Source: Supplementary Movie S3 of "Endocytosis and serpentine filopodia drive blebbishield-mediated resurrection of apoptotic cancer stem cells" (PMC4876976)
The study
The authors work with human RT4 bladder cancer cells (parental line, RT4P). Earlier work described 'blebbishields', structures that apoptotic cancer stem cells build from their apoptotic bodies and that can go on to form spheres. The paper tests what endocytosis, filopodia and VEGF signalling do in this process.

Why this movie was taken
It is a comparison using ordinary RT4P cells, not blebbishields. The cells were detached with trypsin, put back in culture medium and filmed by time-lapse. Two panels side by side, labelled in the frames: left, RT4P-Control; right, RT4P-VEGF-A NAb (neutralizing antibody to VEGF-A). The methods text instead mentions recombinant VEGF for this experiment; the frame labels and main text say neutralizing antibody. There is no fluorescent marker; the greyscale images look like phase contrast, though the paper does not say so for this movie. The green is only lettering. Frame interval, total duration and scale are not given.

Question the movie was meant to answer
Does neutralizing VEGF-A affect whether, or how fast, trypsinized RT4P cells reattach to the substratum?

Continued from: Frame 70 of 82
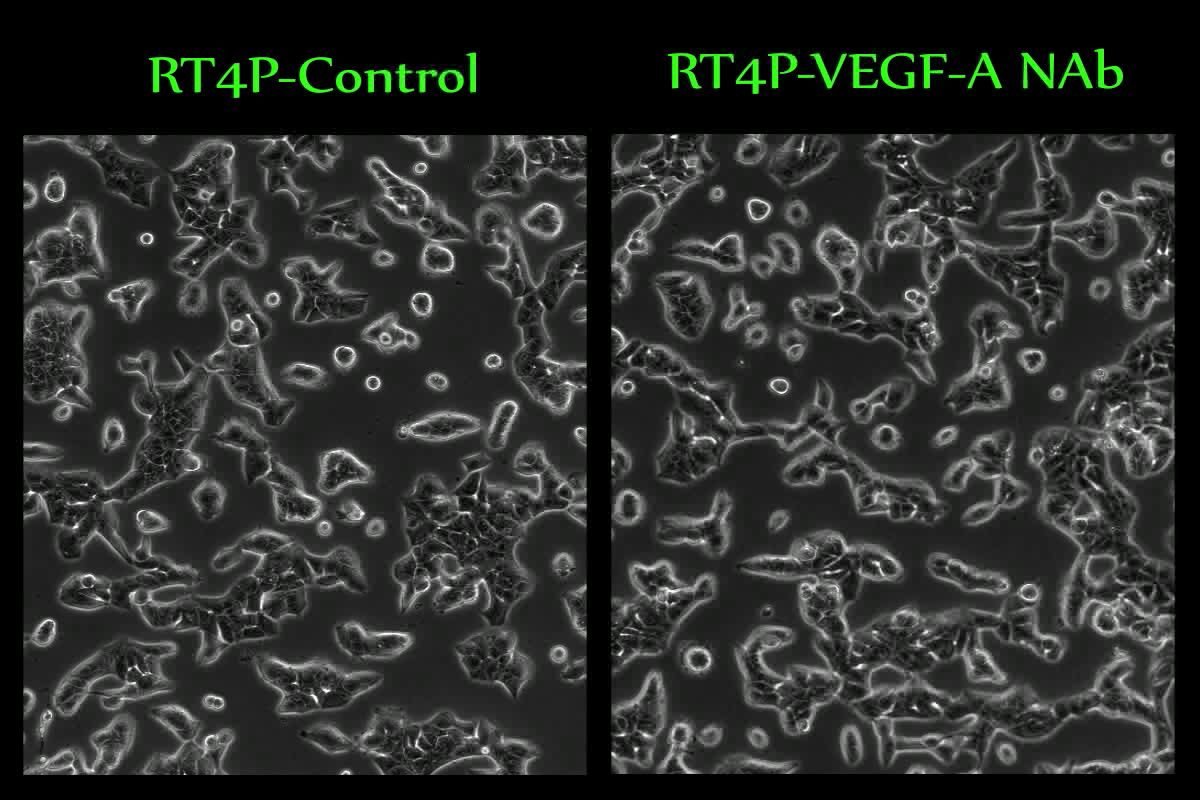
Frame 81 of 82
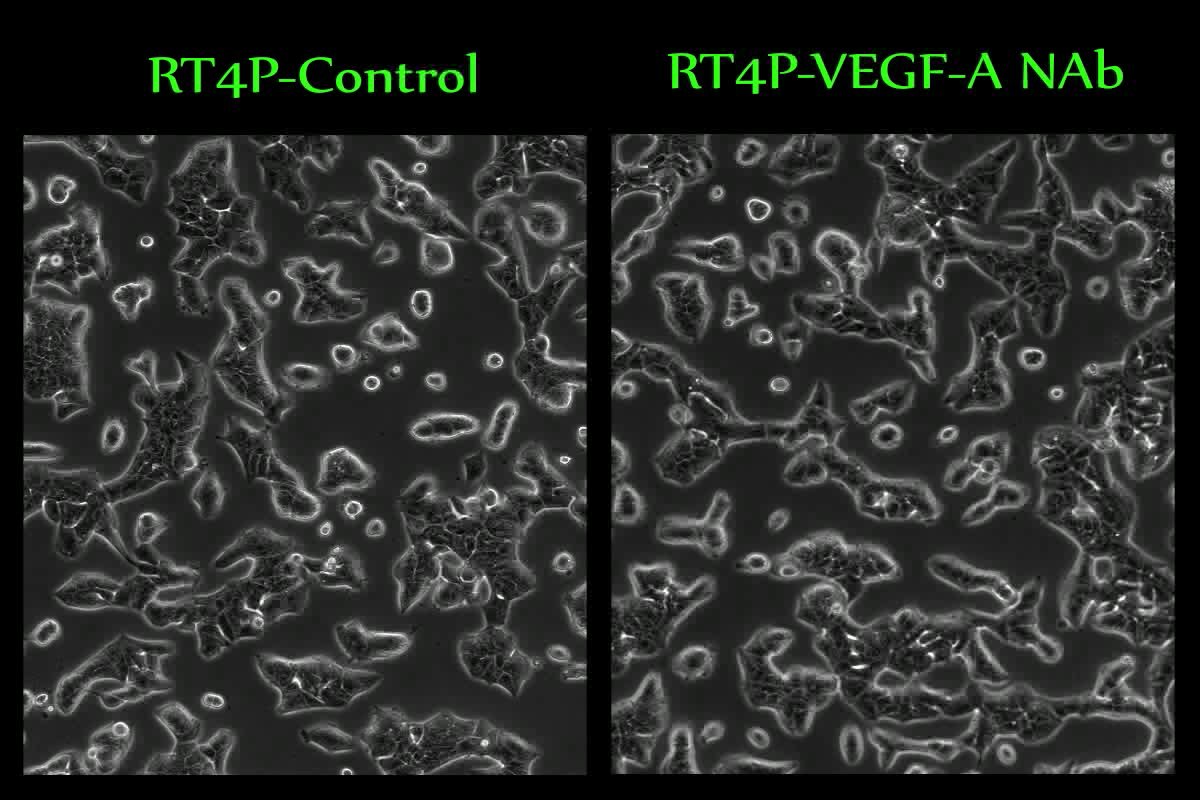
The RT4P islands have become anchored, proliferating epithelium while still exchanging connections. Among antibody-treated cells, one cell at the edge of an island and another inside a slender group above it each round up, double and flatten again within a few frames, as dividing cells do. Neutralizing VEGF-A therefore does not prevent proliferation or re-attachment of daughters.

A third case is less clear. A bright round body that has sat on that island's arm for more than twenty frames touches the slender group and separates into two. One part flattens onto the arm, while the other stays bright at the slender group's tip, linking the two. Because two round cells lay partly overlapped there earlier, this may be a stacked pair coming apart, not a division. It does show that a long-rounded cell can still spread.

Contacts keep turning over. A long antibody-treated tip keeps its end in place while a cell in it rounds up, and the cluster beneath, which had carried bright rounded cells, smooths into a dome with a clearer gap above it. Another antibody-treated group extends a point that meets the upper sheet. In the control, the small island is linked to the large sheet again from about frame 72, and that neck broadens. I see no reattachment deficit with the antibody, although one field each, unequal density and unverified blockade leave small effects unresolved.

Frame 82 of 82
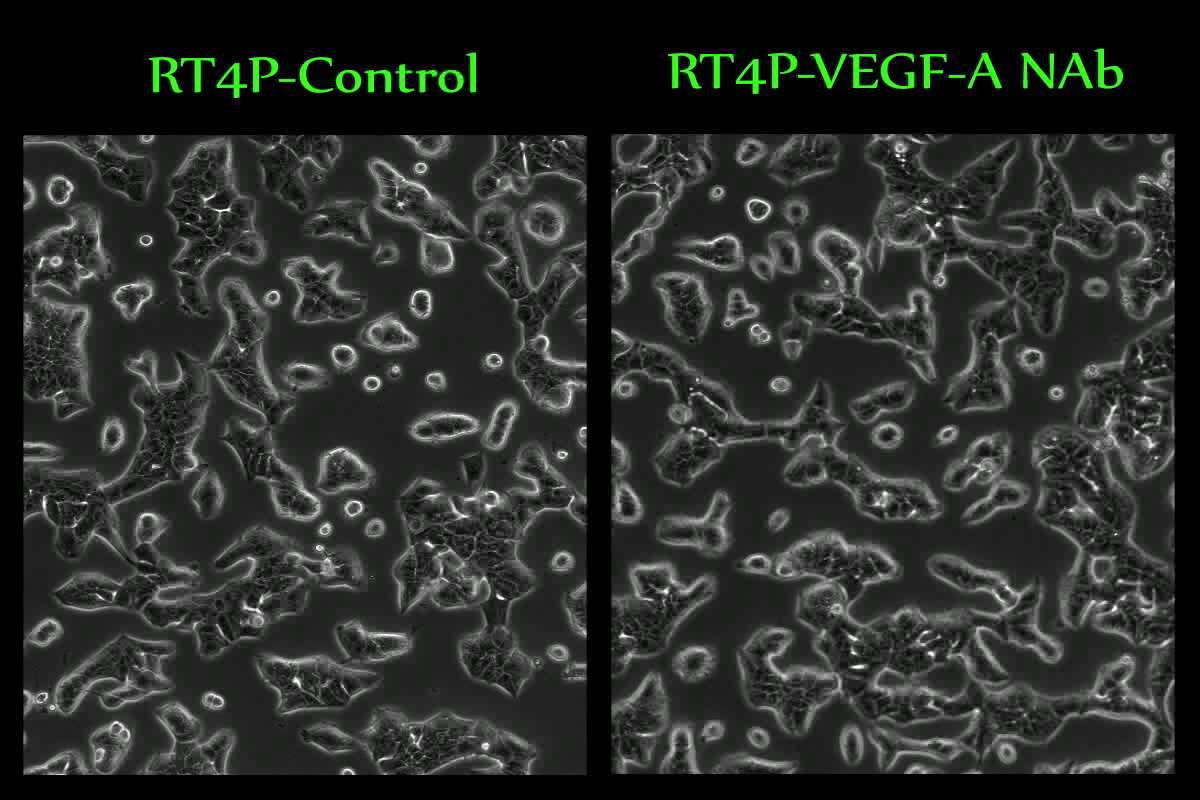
The RT4P islands hold almost the same outlines and connections across this single interval, as expected of clusters whose grip on the dish and on each other now roughly balances their contractile tension. Remodelling needs longer than one interval to show. The neck to the small control island and the long antibody-treated bridge both persist. A thin, flat control cell just outside the large sheet seems to lengthen toward it, probably by actin-driven protrusion, but the change is small and contact is uncertain.

What does change is that a rounded cell becomes a bright pair in each condition: in the control on a group near the lower edge, and with the antibody in an isolated cell that had long stayed low and round without joining an island. Both had brightened and rounded over the few preceding frames, so division is likely, although re-spreading is not seen. At least some isolated round cells are therefore probably alive and cycling.

The movie ends with attached, flattened islands in both conditions and no visible reattachment deficit when VEGF-A is neutralized. That suggests parental RT4P cells can reattach without extracellular VEGF-A, if the antibody really blocked it.

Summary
Trypsinized RT4P cells rebuild an epithelium by restoring two holds, one on each other and one on the dish, against the contractile tension that keeps detached cells round. No frame interval is given, so times are frame numbers. At frame 1 nearly all cells are round. By frame 2 they gather into chains and clusters, and from frames 3 to 5 neighbours flatten against each other along straight borders, probably through E-cadherin. Those borders run through most clusters by frame 15, with thin, dark areas that suggest integrin-based spreading on the dish. Covered area stops growing around frames 20 to 26, as cells at cluster margins elongate. After that, cells keep thinning while clusters merge (by frame 37), contract, draw out necks and smooth into sheets of polygonal cells (frames 48 to 70), as expected if junctions carry actomyosin tension across many cells. Division, seen as rounding, doubling and re-flattening, begins by about frame 27 in the control and frame 34 with the antibody, and continues to the end. At frame 82 both conditions hold flattened islands beside persistent round cells.

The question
Neutralizing VEGF-A does not visibly prevent or slow reattachment of RT4P cells. Covered area completes half its rise by about frame 6 in the control and frame 7 with the antibody and levels off by frames 20 to 26 in both; island interiors darken, an indirect sign of thinning, along nearly the same course. Straight borders look more widespread with the antibody at frame 5, but a focus change at frame 4 largely explains that. The movie answers partly: it argues against a strong requirement for extracellular VEGF-A, but cannot exclude a modest effect. There is one field per condition, the antibody field starts with roughly 15% more cells, blockade is unverified, and the methods text instead names recombinant VEGF. Flattening also only indirectly reports adhesion, so the first integrin bonds and their strength remain unmeasured. For blebbishields, VEGF-A and VEGFR2 are reported to be required for transformation [PMC4979437], so any such need does not visibly extend to simple reattachment of parental cells.

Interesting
Cells aggregate before they visibly spread (frames 1 to 5). Neighbour contact may promote flattening, or clustering may simply be faster; I am confident of the order, not of causation. Plating single cells at several densities, with or without E-cadherin blockade, would test this.

Some isolated cells and small groups stay round to the end in both conditions, while nearby islands flatten. Not all can be dying: with the antibody, one long-isolated round cell becomes a pair at frame 82, probably by division, and part of a long-rounded pair spreads near frame 80. Others may be slow to restore surface integrins or weakly adhesive. Viability dyes, integrin staining and replating of sorted round cells would separate these.

Island connections are reversible, and division may help break them. A small control island parts from its sheet by about frame 67, just after a cell beside the neck rounds up to divide, and is rejoined by about frame 72, while an antibody-treated bridge persists. I am sure of the sequence, less of the mechanism. Laser-cutting necks, low-dose blebbistatin and blocking mitotic entry would test it.

